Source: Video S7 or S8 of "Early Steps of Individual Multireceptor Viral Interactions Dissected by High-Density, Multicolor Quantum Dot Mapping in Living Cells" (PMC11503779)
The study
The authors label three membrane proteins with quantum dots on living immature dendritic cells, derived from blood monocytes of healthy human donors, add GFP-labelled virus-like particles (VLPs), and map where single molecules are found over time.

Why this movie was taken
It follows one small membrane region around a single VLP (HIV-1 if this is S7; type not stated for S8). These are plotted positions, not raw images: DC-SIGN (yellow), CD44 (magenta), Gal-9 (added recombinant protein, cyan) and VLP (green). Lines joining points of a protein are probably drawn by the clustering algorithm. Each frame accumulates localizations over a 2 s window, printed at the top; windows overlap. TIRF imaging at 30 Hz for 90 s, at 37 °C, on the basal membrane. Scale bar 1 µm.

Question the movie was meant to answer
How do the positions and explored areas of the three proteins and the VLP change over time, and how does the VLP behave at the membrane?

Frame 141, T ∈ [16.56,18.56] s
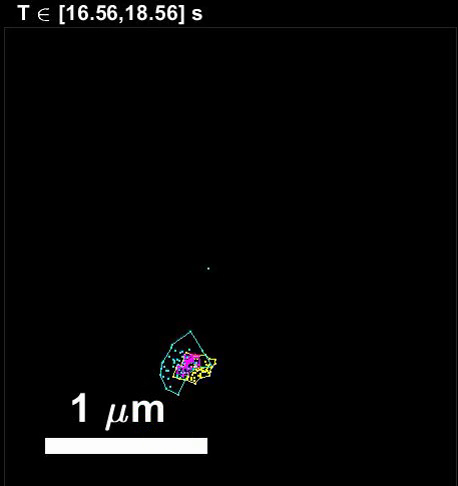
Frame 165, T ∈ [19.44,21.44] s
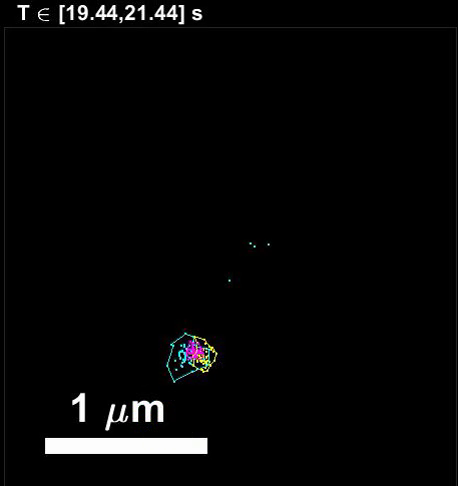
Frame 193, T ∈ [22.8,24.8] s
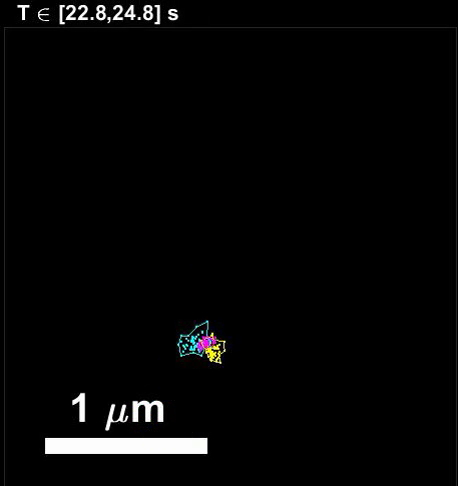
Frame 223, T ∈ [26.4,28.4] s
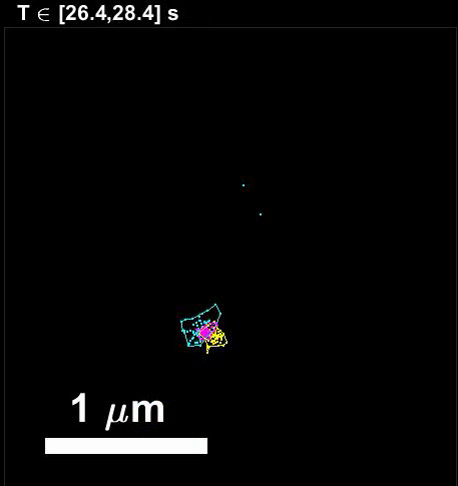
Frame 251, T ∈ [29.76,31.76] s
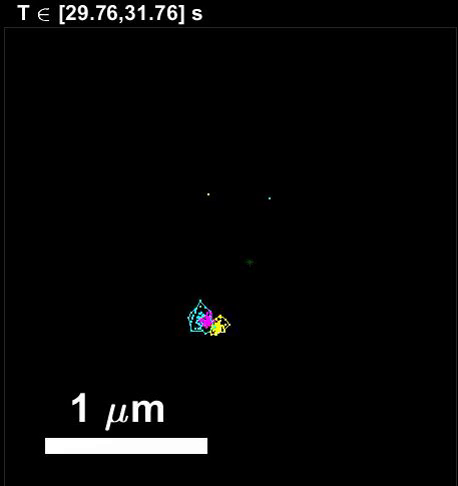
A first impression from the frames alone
The platform changes from a loose exploring patch into a near-rigid, co-moving body. Seen in frames: outlines several tenths of a micrometre wide, changing within seconds, give way to three zones of roughly 0.06–0.12 µm that keep their order and travel together. Inference: zones this small may approach quantum-dot localization precision, so late internal motion may be almost unresolved and each zone could be one or a few immobilized dots. Candidates are crosslinking into a stiff lattice, enclosure in a nascent pit or carrier, or a multicolour quantum-dot aggregate. The notes describe confinement in a corral but not this possible change from fluid to rigid behaviour.

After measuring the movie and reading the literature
Receptor patch shrinks to the microscope's precision limit
In one recorded event, three labelled proteins near a virus-like particle seem to tighten from a loose patch into a rigid trio, but the final spots are about as small as the microscope can measure and their spacing hardly changes, so a true change from fluid to rigid is not shown.

One event was available, so every claim here is 1 of 1. The decisive tests, spot brightness over time and fixed-dot error at matched brightness, cannot be run on plotted positions. The cause of the change is therefore untested.

The movie follows DC-SIGN, CD44 and galectin-9 on a dendritic cell around a virus-like particle. The first reader saw a loose patch become three small zones that travel together. That is correct. Spread per axis falls from 25-37 nm at 16-24 s to 15-19 nm at 48-57 s, the order is kept, and the zones drift together at roughly 10-20 nm/s.

The shrinkage is already published: Fig. 3E plots it, and the authors read it as increased proximity. Yet after 16 s the zones do not approach each other; DC-SIGN to Gal-9 stays at 122-138 nm. Only their widths fall.

Those widths reach the measuring limit. The supplement gives precisions of 18.3, 9.86 and 19.4 nm and alignment errors of 80-96 nm. Drawn as in the movie, the published precisions would give 24, 15 and 23 nm for CD44, DC-SIGN and Gal-9; the movie shows 15, 16 and 19. A still DC-SIGN spot has 19-23 nm. So rigidity cannot be read from size, as the reader suspected. Each protein also settles at about one detection per camera frame, so each zone may be one dot, or several unresolved ones.

Rigidity is not seen in the motion either. Relative displacement of the zones exceeds simulated white noise early (14-18 against 6.5-11 nm) and late (9-14 against about 5 nm), though late values may be inflated by the green symbols.

Neighbours without a detected virus are mixed. One of three, about 0.9 µm away, narrows in CD44 from 48 to 23 nm and travels in parallel; two, followed for less time, show no clear trend. A still spot argues against stage drift, so co-motion likely reflects local movement of the cell. Most narrowing precedes repeated virus detection. Neither of two independent virus movies showed the change by eye.

I slightly favour improving localization as the main cause (about 45%) over real confinement (about 35%). CD44 narrowing at full detection rate, and two neighbours without a trend, count against my preference.

The nearest opened paper beyond the source shows virus-linked slowing at pre-existing receptor clusters, with controls (PMC12032283). What remains new is a measurement caution for one published event.

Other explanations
Causes of the narrowing:
1. Real progressive confinement of the labelled receptors (about 35%). For: motion beyond white noise at 16-24 s (14-18 nm against 6.5-11), and 2 of 3 neighbours without clear compaction. Against: excess relative motion remains late (9-14 against about 5 nm); most narrowing precedes repeated VLP detection.
2. Galectin- or VLP-driven crosslinking into a stiff lattice (about 10%). Against: separations do not shrink after 16 s and timing precedes the VLP. Not tested directly.
3. Pit or carrier (about 5%). No clathrin, pH or depth data.
4. Other or mixed (about 5%).
Separate question, what the object is: a multicolour dot aggregate or multi-dot carrier present throughout could underlie causes 1-4 (about 30%). For: unbroken detection in three colours for over 40 s, common drift. Against: free biotin and single-chain antibodies were used to limit crosslinking.
Rejected: stage drift as the cause of co-motion, because one still DC-SIGN spot moves under 1 nm/s, if it is fixed to glass (inference). Plotting bias is a few nm and Fig. 3E shows the same fall.

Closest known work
PMC11503779 (opened; source): same event and same shrinking radius, read as proximity. Left as new: only the comparison with the precision and registration floor, the constant zone separation, and the 1 of 3 neighbour compaction.
PMC12032283 (opened at passages): bat influenza H18N11 attaches to pre-existing MHCII clusters, enlarges them and slows MHCII; alike in virus-linked slowing at pre-existing clusters, different in having mock and other-virus controls and about 1,000 tracks per condition.
PMC10065798 (opened at passages): Siglec-1 nanoclusters, immobile and confined fractions, HIV-1 capture by dendritic cells; different receptor, no single-event compaction seen in those passages.
PMC5532264 (abstract only): DC-SIGN glycans restrict diffusion and favour clathrin pits.
PMC12456409 (abstract only): galectin-9 organizes CD44 on dendritic cells.
PMC10704905 (abstract only): removes blobs from immobilized particles in MINFLUX data.

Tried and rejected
Stage drift for co-motion: rejected. Pure white-noise clouds: came out against, both early and late; late values may be inflated by green overplotting. One fixed registration offset for all clusters: not supported, neighbour offsets are of roughly similar size but differ in direction. Compaction shared by all neighbours: not supported, 1 of 3; the 0.72 rank correlation joins two falling trends and is weak, and the left neighbour gave 0. The first neighbour track lost its target and was redone. The still spot is wider than the platform DC-SIGN, so it bounds the floor only loosely, and it is not proven to be on glass. Late DC-SIGN spread (13.5-16 nm) is above the stated 9.86 nm before rendering and drift are allowed for. CD44 measured (15 nm) is below the rendered published value (24 nm), so the published precision is not an exact floor for this object. 0-9 s values and post-57 s sizes are unreliable. Raw overlay si_005 was only viewed. One literature search gave nothing relevant.

